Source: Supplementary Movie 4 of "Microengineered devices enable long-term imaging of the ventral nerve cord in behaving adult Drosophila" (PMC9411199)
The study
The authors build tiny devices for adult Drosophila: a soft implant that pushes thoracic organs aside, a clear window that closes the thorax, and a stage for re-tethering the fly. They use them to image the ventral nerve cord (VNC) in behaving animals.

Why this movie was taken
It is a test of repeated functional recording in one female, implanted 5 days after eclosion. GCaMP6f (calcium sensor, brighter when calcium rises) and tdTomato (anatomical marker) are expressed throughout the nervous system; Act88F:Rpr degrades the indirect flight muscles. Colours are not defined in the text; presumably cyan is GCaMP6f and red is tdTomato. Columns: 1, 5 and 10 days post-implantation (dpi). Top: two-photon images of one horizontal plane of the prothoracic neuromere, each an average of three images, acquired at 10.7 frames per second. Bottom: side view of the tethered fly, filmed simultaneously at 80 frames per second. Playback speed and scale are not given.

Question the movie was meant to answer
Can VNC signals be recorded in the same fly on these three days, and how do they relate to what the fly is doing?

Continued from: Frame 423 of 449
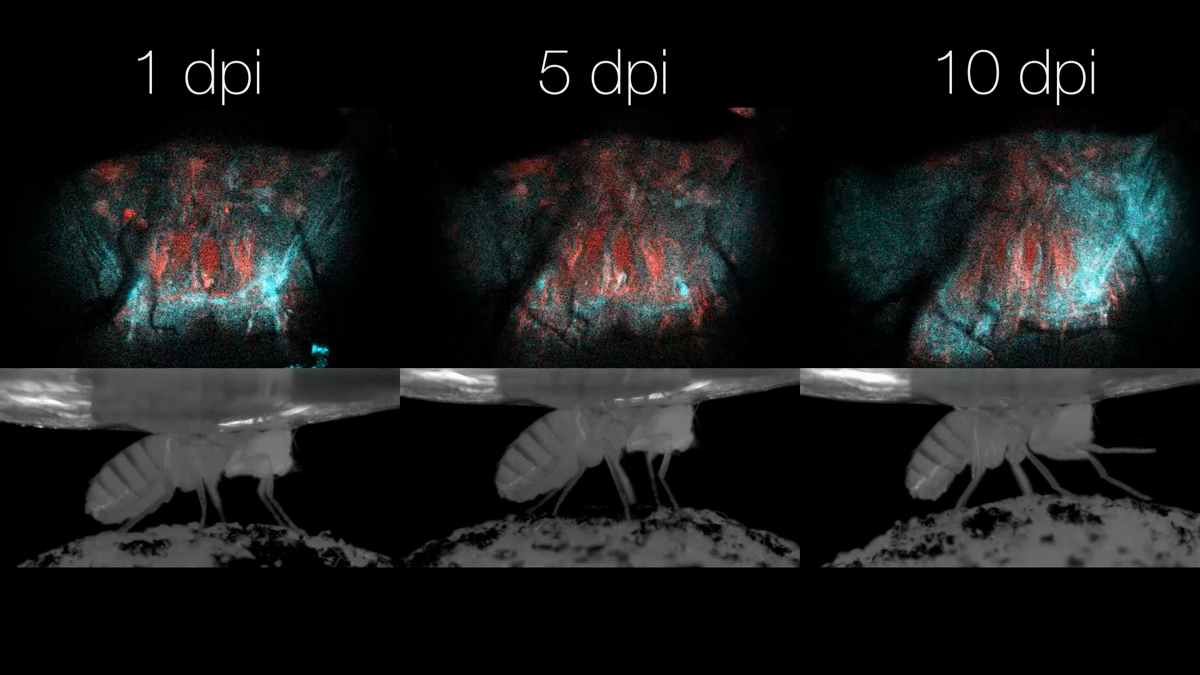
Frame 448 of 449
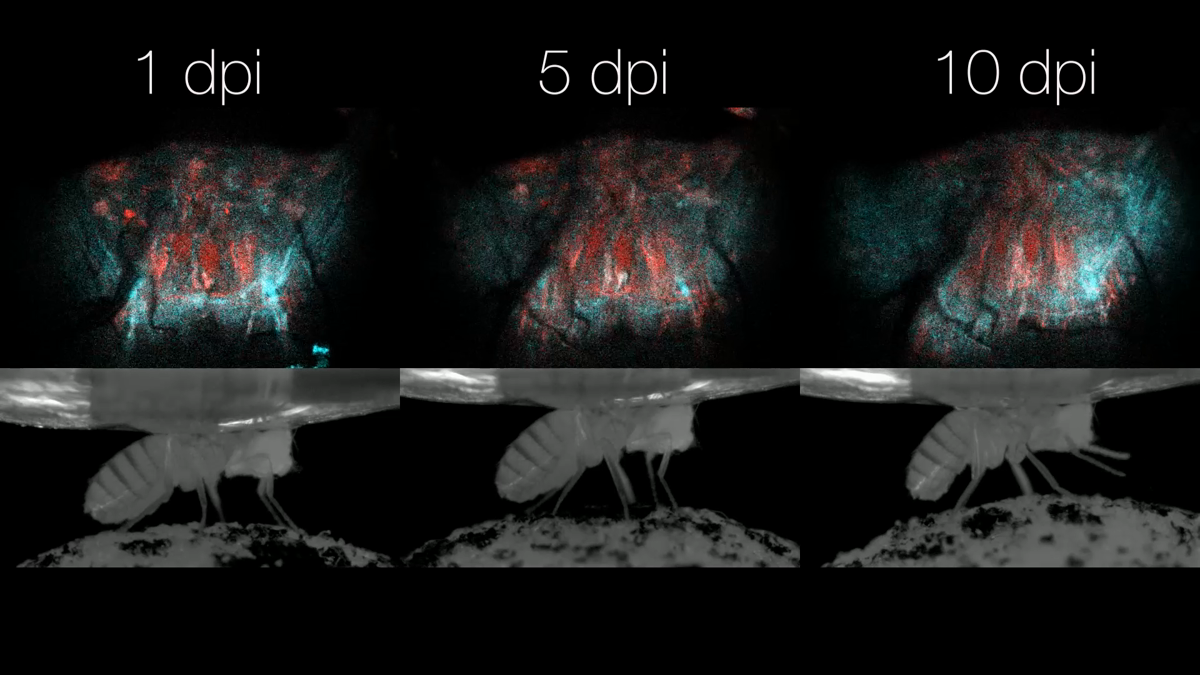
At 10 dpi prothoracic calcium continues to decline while the forelegs are still working in front of the head, but their movements are also getting smaller, so signal may follow how vigorously the legs move rather than whether they move. The forelegs alternate between apart and together, probably rubbing, swing low together, then draw up and closer to the head, while the other legs stay planted. GCaMP6f beside the tract ends stays broad through the first strokes, then narrows toward its core as the lateral neuropil and opposite patch dim by a fifth to a quarter. The gradual fade fits falling calcium as drive wanes; a slight tissue shift may affect the last step.

At 1 and 5 dpi the fly stands with little further calcium change. At 1 dpi the tract-end patches and connecting band slip only slightly and remain bright, while lateral neuropil stays dim, so signal level in stance differs between regions and sessions. Plane, sensor level or neural state could explain that. Changes within sessions, especially at 5 and 10 dpi, are the better evidence that behaviour-related activity remains recordable in this fly.

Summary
The prothoracic neuromere receives descending commands and foreleg touch and joint feedback, and drives foreleg muscles through interneurons and motor neurons. Pan-neuronal GCaMP6f pools calcium from all of these cells; tdTomato helps separate calcium from tissue movement. Times are frame numbers because playback speed is not given.

In all three sessions the fly mostly moved its forelegs between the head and an extended position, probably grooming, while the other legs stayed planted. At 10 dpi, lateral activity fell as the fly went from head contact to rubbing and then stood (about 130–208), surged when foreleg movement resumed (from about 240), then fluctuated between one-sided and bilateral until it declined as the strokes shrank (about 405–448). At 5 dpi, activity moved between regions within grooming, then fell when the forelegs were planted (about 298–337), quickly in lateral neuropil and slowly beside the tract ends. At 1 dpi, changes were smaller but followed the same rule: lateral neuropil dipped when the forelegs went down briefly (about 157–175) and dimmed again as grooming wound down and stopped (about 360–448). Each calcium image comes with one view of the legs, roughly two per stroke at best if strokes run at the 5–7 Hz known for fly grooming (PMC8694699), so bouts can be followed but single strokes cannot.

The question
Largely answered for this fly. The same neuromere landmarks and changing GCaMP6f signals are visible at 1, 5 and 10 dpi, so repeated recording worked, and in each session neuropil calcium was higher during foreleg grooming than standing. With tissue movement allowed for, lateral GCaMP6f in standing is about half its grooming level at 5 and 10 dpi and about three quarters at 1 dpi; tract-end GCaMP6f is about three quarters at 5 and 10 dpi and nine tenths at 1 dpi, while tdTomato there changes little. Frames 1 and 96 against 208 show this at 10 dpi, with recovery by about 272; 289 against 448 shows it at 5 and 1 dpi. Plane, tilt and brightness differ between days, so signal strength cannot be compared across sessions. One fly with few stops, tissue that shifts with posture and no sustained walking gives only a limited account of behaviour.

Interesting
First, at 10 dpi recruitment was often one-sided, with the other half joining late (272–289, 337–367). This could reflect unequal foreleg use or commissural recruitment, but tilt and tissue shift may contribute. Confidence: moderate for the timing, low for the cause. Test: track both forelegs in 3D, record several planes and silence commissural neurons.

Second, the signal rose and fell with the amount of foreleg movement within grooming at 1 and 10 dpi, but at 5 dpi the tract-end patches did not, and they waned while strokes continued (110–130). Some neurons may encode vigour and others a grooming phase. Confidence: moderate for the link, low for the split. Test: regress tdTomato-corrected signals on joint angles and contact, using cell-type-specific GCaMP.

Third, when the fly stopped at 5 dpi, the tract-end patches took about three to five times longer to decline than lateral neuropil. They fell over at least a second, slower than GCaMP6f's half-decay of about 0.4 s in fly larval nerve terminals (PMC4846379), so their drive probably faded gradually. Meanwhile a streak among the midline tracts held its level, perhaps axons active in stance. Confidence: moderate for the slow decline, low for the streak. Test: image labelled ascending, descending and local neurons in volumes across many grooming-to-standing transitions.

